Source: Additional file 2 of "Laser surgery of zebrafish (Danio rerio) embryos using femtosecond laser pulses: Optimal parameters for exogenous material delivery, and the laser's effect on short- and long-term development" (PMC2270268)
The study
The authors focus femtosecond near-infrared laser pulses (800 nm) on cells of early zebrafish embryos to open pores for delivering foreign molecules. They then rear treated and control embryos and compare their hatching and body form.

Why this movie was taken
It belongs to the part on later development. It is a live video, in top view, of one wild-type larva that was laser-treated at the 2/4-cell stage and reared to 5 days post-fertilization. For this part of the study, embryos were treated at 45 mW with 100 ms exposures, three per pore, three pores per cell, in at most two cells, while still inside the chorion and without fluorescent dye; these settings presumably apply to this larva. Single panel, apparently transmitted light, with no fluorescent marker described. No control larva is shown. Frame interval, magnification, scale and any anaesthesia are not stated.

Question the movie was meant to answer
What does a larva treated with the laser as an early embryo look like, alive, at 5 days?

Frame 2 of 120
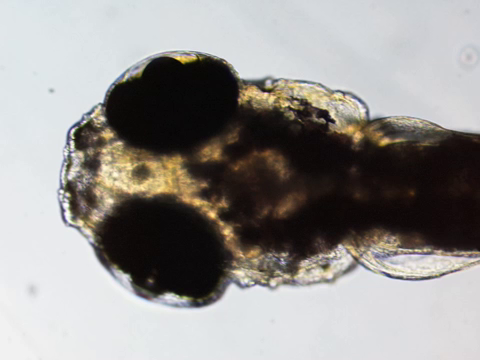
This is the head and front trunk of a hatched zebrafish larva, and the test is whether cells opened by laser at the 2/4-cell stage could still build it properly. Each blastomere then gives rise to a large share of the embryo, so lasting damage could cause widespread defects. In other cells, calcium-triggered membrane repair reseals small pores within seconds to minutes, and early fish embryos can often compensate for some lost cells; either could have protected this one.

By 5 days a larva normally sees, breathes with moving jaws and gill covers, and swims. Here both eyes are large, similar in size and opaque, because melanin in the retinal pigment epithelium absorbs the transmitted light. A rounded lens bulges from one eye; its absence from the other outline probably reflects a slight roll of the head. The forebrain lies between the eyes, with a small dark midline spot that is probably a melanophore, though the pineal is possible. Melanophores darken the head behind, translucent gill-cover regions flank it, and a pectoral fin lies folded against each side of the trunk.

The visible anatomy is thus well formed and roughly symmetrical. One frame cannot show heartbeat, breathing or movement, and without a control, subtle defects cannot be excluded.

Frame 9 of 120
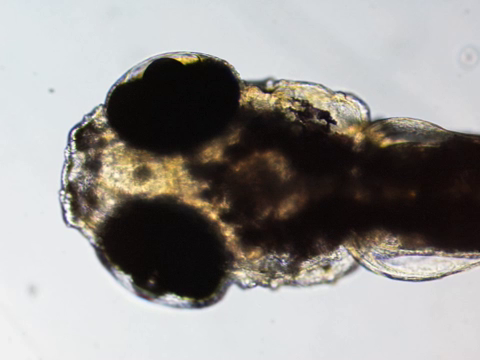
The larva rests, with no swimming bout, no fin beat and no stroke of the jaw or gill covers, yet something inside it is moving. A pale window in the pigment behind the eyes, near the midline and between the gill covers, flickers through about one and a half cycles while its surroundings stay steady. Light here passes up through the full depth of the head, and in zebrafish larvae the heart lies beneath about this level, so a beating heart or pulsing blood could shade the window. So few cycles cannot yet establish a rhythm.

The whole visible body, from snout to pectoral fins, also slides slightly tailward and away from the side of the eye with the visible lens, by about 1% of an eye's length. Eyes, gill covers and fins travel together, so this is neither an eye movement nor a bend. The fixed specks may lie in the optical path, so a shift of the dish cannot be told from a shift of the animal.

External stillness says little about laser damage: larvae of this age rest between bouts, and this one may have been anaesthetised or restrained. The head pigment pattern is unchanged, as expected over a brief interval, because melanophores usually take minutes to redistribute their pigment.

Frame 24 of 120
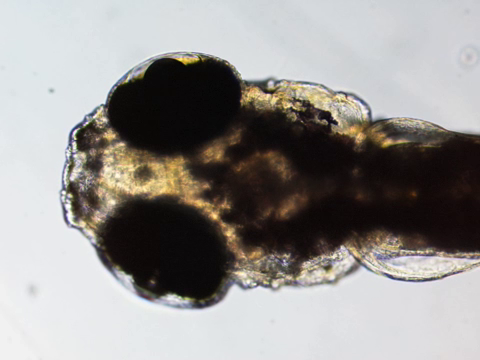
The larva's heart is probably beating. The pale window behind the eyes pulses through almost three more cycles in these fifteen frames, making about four evenly spaced cycles since the start, roughly one every five frames. Neighbouring parts of the window change out of step, as chambers filling and emptying in turn could produce, though flowing blood or moved tissue might do the same. The jaw and gill covers do not share the rhythm, so breathing is a less likely source.

The animal otherwise stays at rest, and both pectoral fins remain folded. Its whole visible body drifts a little further tailward, snout, both eyes, gill covers and fins together by about the same small amount, so nothing points to a roll of the head or a turn of one eye.

Absent gill-cover beats need not mean distress. In other work, skin alone can supply a zebrafish larva's oxygen until about 14 days, with the gills taking over later (PMC4097112), so breathing movements could be sparse or, under anaesthesia, suppressed. Head form and pigment pattern hold, so this interval shows no sign of a laser-induced defect, and swimming is not tested.

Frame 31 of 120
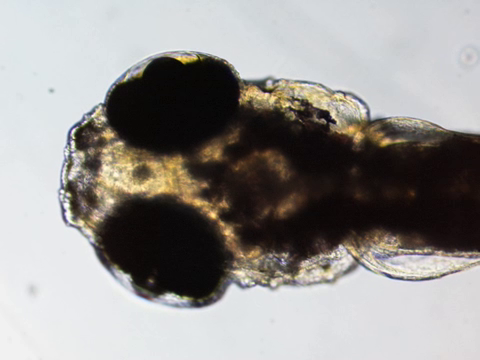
The larva's probable heartbeat continues while its resting body reverses its drift. The pale window behind the eyes pulses a little more than once, keeping the earlier spacing. Over the same frames the whole visible body finishes a small tailward movement and then slides snoutward and toward the side of the eye with the visible lens, by a little over 1% of an eye's length. Both eyes, both gill covers and both pectoral fins go together, so the body moves as one stiff piece and neither head nor eye turns separately.

The reversal argues against simple settling in one direction. It is also slower than the pulse: the body has gone out and started back while the window pulsed several times, so single heartbeats are unlikely to be pushing it. Movement of the water or the dish, or weak muscle activity further down the trunk, would fit better, but the frames cannot separate them. No jaw, gill-cover or fin stroke accompanies the slide, so breathing and swimming remain undemonstrated.

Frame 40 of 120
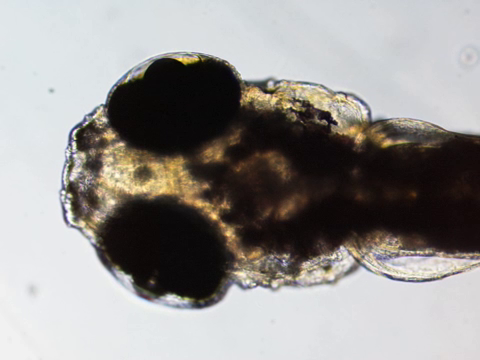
The larva's body slides back tailward and away from the side of the eye with the visible lens, undoing most of the last movement. Snout, both eyes, gill covers and both pectoral fins all shift by similar small amounts, a little over 1% of an eye's length, so the visible animal again moves as one stiff piece. The lens keeps its place within the eye outline, and there is no sign of an independent eye movement or of a bend at the neck.

The probable heartbeat continues beneath: the pale window behind the eyes pulses between one and two times at its earlier spacing. One out-and-back slide of the body has now outlasted several pulses, so the heart is a poor candidate for driving it beat by beat. A slow rocking of the dish or water, or weak trunk-muscle activity outside the view, remains possible. No jaw, gill-cover or fin stroke appears.

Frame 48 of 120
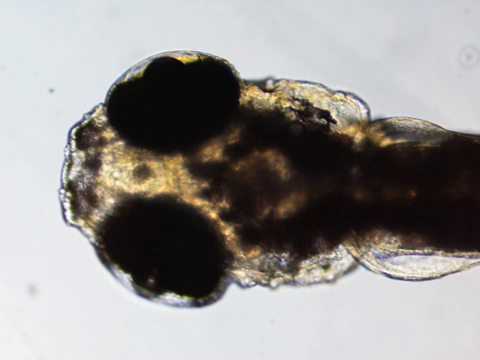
The larva's body reaches the end of its tailward slide early in this interval, then moves back snoutward and toward the side of the eye with the visible lens. Both eyes, the midline spot, gill covers and folded pectoral fins all take part. The snout has shifted slightly further sideways than the fins, and this difference has built up since the start: the animal has turned by about one-sixth of a degree, head toward that side. Its outline is otherwise unchanged, so it is pivoting as a stiff body without bending or rolling.

The window behind the eyes pulses about one and a half times more, so the probable heartbeat keeps its pace while the body reverses slowly. Gentle movement of the water or dish, or muscle activity beyond the view, could carry the body; no jaw, gill-cover or fin stroke does so visibly. This is evidence of neither breathing nor swimming, nor of a laser effect.

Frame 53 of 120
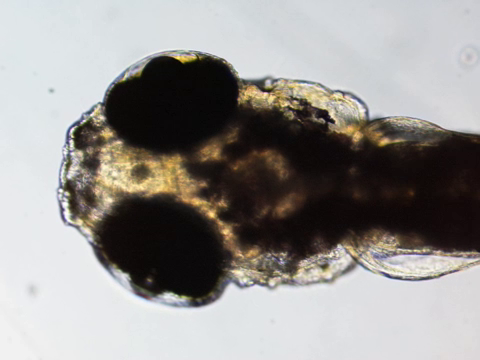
The larva continues its snoutward slide, and the front trunk goes with the head. The snout margin, midline spot, both eyes, both gill covers and both folded pectoral fins advance by nearly the same amount, a little over 1% of an eye's length, with a smaller shift toward the side of the eye with the visible lens. The lens keeps its place in the eye outline. Because the distance from snout to fins does not measurably change, the neck neither stretches nor flexes and the body is carried as one piece.

No tail beat can be seen, because the tail is out of view, and neither the fins nor the gill covers make a stroke that could propel the animal. Passive movement of the water or dish therefore remains at least as likely as muscle activity. The window behind the eyes pulses not quite once, compatible with the same steady heartbeat, and head form is unchanged.

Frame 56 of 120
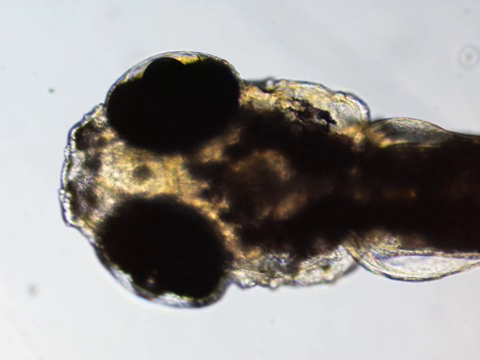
The larva's whole visible body moves back tailward, undoing most of the last forward slide in only three frames. Both eyes, the midline spot, the snout, both gill covers and both folded pectoral fins retreat by nearly the same amount, about 1% of an eye's length, and also shift away from the side of the eye with the visible lens. With no difference between head and fins, there is no recoil at the neck to explain: the animal is being carried as a stiff piece.

The movement runs smoothly across the three frames, unlike the abrupt bend of a startle or swimming bout. Water or dish movement would fit, and trunk muscle acting beyond the view cannot be excluded. The window behind the eyes completes only about half a pulse in this short time, so the interval adds little on the heartbeat. No gill-cover stroke is visible, and head form is unchanged.

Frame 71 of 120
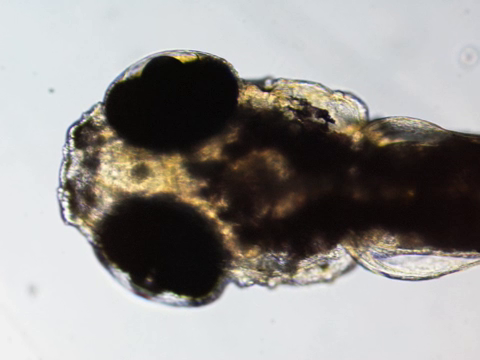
The larva's body drifts a little further tailward, pauses, and then slides snoutward over roughly the last five frames, ending ahead of where it began. Snout, both eyes, gill covers and both pectoral fins make the same excursion together, shifting also toward the side of the eye with the visible lens. The slow turn of the head toward that side continues and now totals about a quarter of a degree. There is no separate movement of the neck, and the lens keeps its place in the eye outline.

The window behind the eyes pulses nearly three times, before, during and after the pause. A steady heartbeat beneath a body that stops and then moves again supports two unrelated processes: a regular heart, and a slow irregular drift of the whole animal. The drift could come from water or dish movement, or from weak trunk-muscle activity. The gill covers show no stroke of their own, and head form and pigment pattern are unchanged, so nothing here points to a laser effect.

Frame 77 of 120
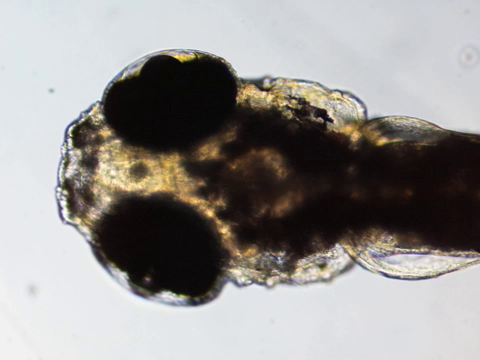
The larva slides further snoutward after a pause of about two frames, and its front trunk travels with it. The snout margin, midline spot, both eyes, both gill covers and both folded pectoral fins advance by similar amounts, a little over 1% of an eye's length, with a smaller shift toward the side of the eye with the visible lens. The turn of the head toward that side also increases slightly. The lens travels with its eye.

The advance has now lasted roughly eleven frames with that one pause, longer than the forward slides before it. Earlier slides reversed sooner, so the drift is irregular and not a fixed cycle, which makes a rhythmic driver such as the heart or breathing unlikely. The window behind the eyes pulses about once, as before. Neither gill cover makes a stroke, and head form is unchanged.

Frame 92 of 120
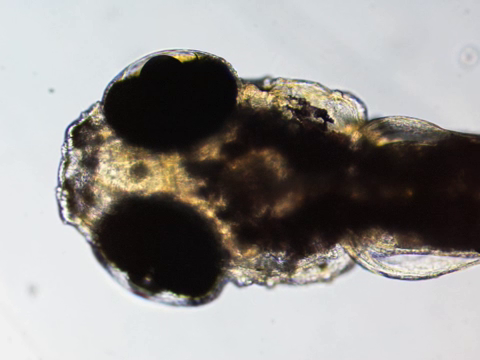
The larva's body is now almost stationary. Snout, both eyes, gill covers and fins end close to where they began, after a very slight forward movement and an equally slight return, and the slow turn of the body has halted. The lens keeps its place in the eye outline, and the gill covers and folded pectoral fins show no stroke.

With the body this quiet, the internal rhythm stands out: the window behind the eyes pulses almost three times at its usual spacing and strength. The pulse therefore does not depend on the body's drift, and movement of the whole animal cannot be its cause. A beating heart below the head remains the best explanation, although the chambers themselves are not resolved. The stable head form and pigment pattern add no sign of a laser-induced defect, and breathing and swimming stay untested.

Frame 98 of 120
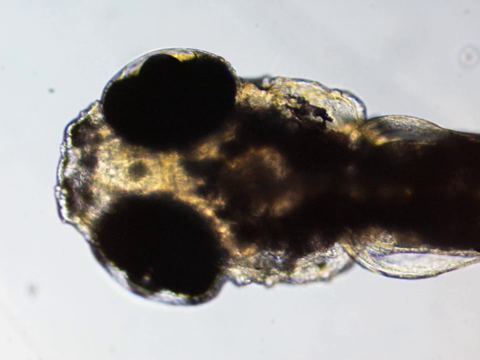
The larva leaves its quiet position and slides snoutward and toward the side of the eye with the visible lens, mostly in the second half of the interval. Both folded pectoral fins advance as far as the snout does and move sideways almost as much, so the whole visible body shifts as one piece, by about 1% of an eye's length. The slow turn stays halted, and the lens travels with its eye. Neck extension is not needed to explain this.

Because the body moves forward without a fin stroke or a visible bend, it is probably being carried, by water or dish movement or by tail or trunk action beyond the view. The window behind the eyes pulses about once, with no break in the probable heartbeat as the body starts to move. The gill covers make no separate stroke, and head form is unchanged, so nothing new bears on the laser's effect.

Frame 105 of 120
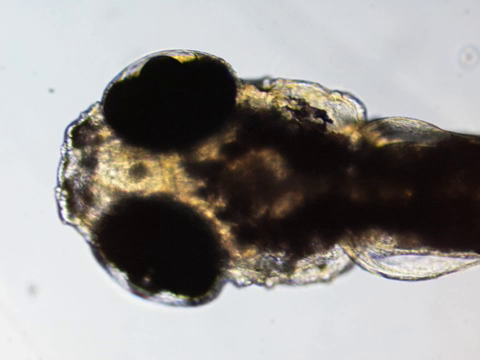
The larva's body swings back across its axis, away from the side of the eye with the visible lens, while its forward slide peaks and begins to reverse. All visible parts take part, but the pectoral fins move furthest sideways and the snout least. That gradient along the body is a small turn, head toward the lens-eye side, and it is the largest turning step so far, after a long pause. Both sides of the head move nearly equally, so a roll is not supported. The lens travels with its eye.

A stiff body that shifts and turns at once could be pivoting on a contact with the dish or mounting medium, or being pushed by the unseen trunk or tail. The window behind the eyes pulses about one and a half times through it, so the probable heartbeat continues. The gill covers make no separate stroke and head form is unchanged.

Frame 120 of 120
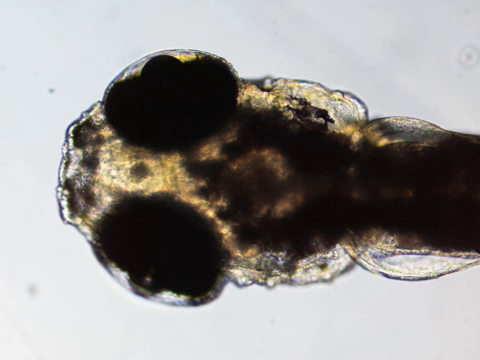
The larva's whole visible body eases back tailward, undoing part of its forward slide. The opposite eye, both gill covers and both pectoral fins retreat about as far as the eye with the visible lens does, in an early step and a later one with a pause between, so the head is not moving on a still trunk. The slow turn has nearly stopped, at about four-tenths of a degree from the start.

The window behind the eyes pulses nearly three more times. It has kept its spacing and strength to the end, about 22 cycles in all at one per five to six frames, which is strong evidence for an internal rhythm and most probably a beating heart.

The head also keeps large pigmented eyes, rough symmetry and clear fin and gill-cover tissue, without the clouding expected of dying tissue. In this larva, laser treatment was thus compatible with a well-formed head and front trunk and, probably, a regular heartbeat at 5 days. Breathing, swimming and the tail remain untested, and one larva without a control cannot exclude subtle effects.

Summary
By 5 days a zebrafish larva has normally turned its early blastomeres into working eyes, brain, heart, jaw, gills and fins. This larva, laser-treated at the 2/4-cell stage, shows two large melanin-filled eyes, a forebrain between them, a pigmented head, translucent gill covers and folded pectoral fins, all present from frame 2 to frame 120. In other systems, membrane resealing and embryonic compensation limit such damage, but the movie does not show either.

A pale window in the pigment behind the eyes pulses throughout: about 22 evenly spaced cycles, one per five to six frames, with steady strength. Its place near the midline between the gill covers, its regularity and its absence from jaw and gill-cover edges point to a heartbeat seen through the head. The chambers are not resolved, so this remains an inference.

The larva made no swimming bout, fin beat or visible gill-cover stroke. Its head, fins and front trunk drifted together as one stiff body: back and forth until about frame 66, forward until frame 77, nearly still until frame 92, then forward and partly back. The full range was about 5% of an eye's length. The body also turned by about 0.4 degrees. This drift was slower and less regular than the pulse; water, dish movement or unseen trunk muscle could cause it.

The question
The movie answers this fairly well for the front of the animal. At 5 days this larva has a well-formed, roughly symmetrical head and front trunk: paired pigmented eyes, a rounded lens visible at one of them, gill covers and paired pectoral fins. Frame 2 shows this anatomy, and frames 31, 56, 92 and 120 show it unchanged. No gross defect is visible there.

"Alive" is supported by the steady internal pulse and the clear tissue. The small body shifts are weak evidence, because the animal could be carried passively. Without a frame interval the pulse cannot be converted to a heart rate. Larvae of 5-7 days elsewhere averaged 188 beats per minute (PMC11413934), which would match this spacing at about 17 frames per second, so a normal rate is plausible but untested. Breathing and swimming are not shown, and the tail is out of view. One larva without a control cannot show that the treatment is harmless.

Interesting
1. The window behind the eyes pulses regularly, and its parts pulse out of step. This could be atrium and ventricle beating in turn, blood surging through vessels, or tissue pushed by the heart; hidden breathing movements are less likely. I am confident of the rhythm and fairly confident that it is cardiac. Side-view filming at a known frame rate, with top and side views recorded together, would test it, and untreated siblings would show whether the rate is normal.

2. The snout and gill-cover margins look bumpy, while the fin margins look smooth. This could be normal surface relief, including sensory organs, or mild epidermal damage from handling or mounting. My confidence in damage is low. Higher magnification, a dead-cell dye and handled, untreated siblings would test it.

3. Pigment and eye outline differ between sides: a dark patch lies over one gill cover, and a lens bulges from only one eye. A slight roll and normal melanophore variation probably explain this; a laser-induced asymmetry is possible but unlikely. Imaging level larvae from several angles, alongside controls, and tracing the descendants of the treated blastomere would test it.

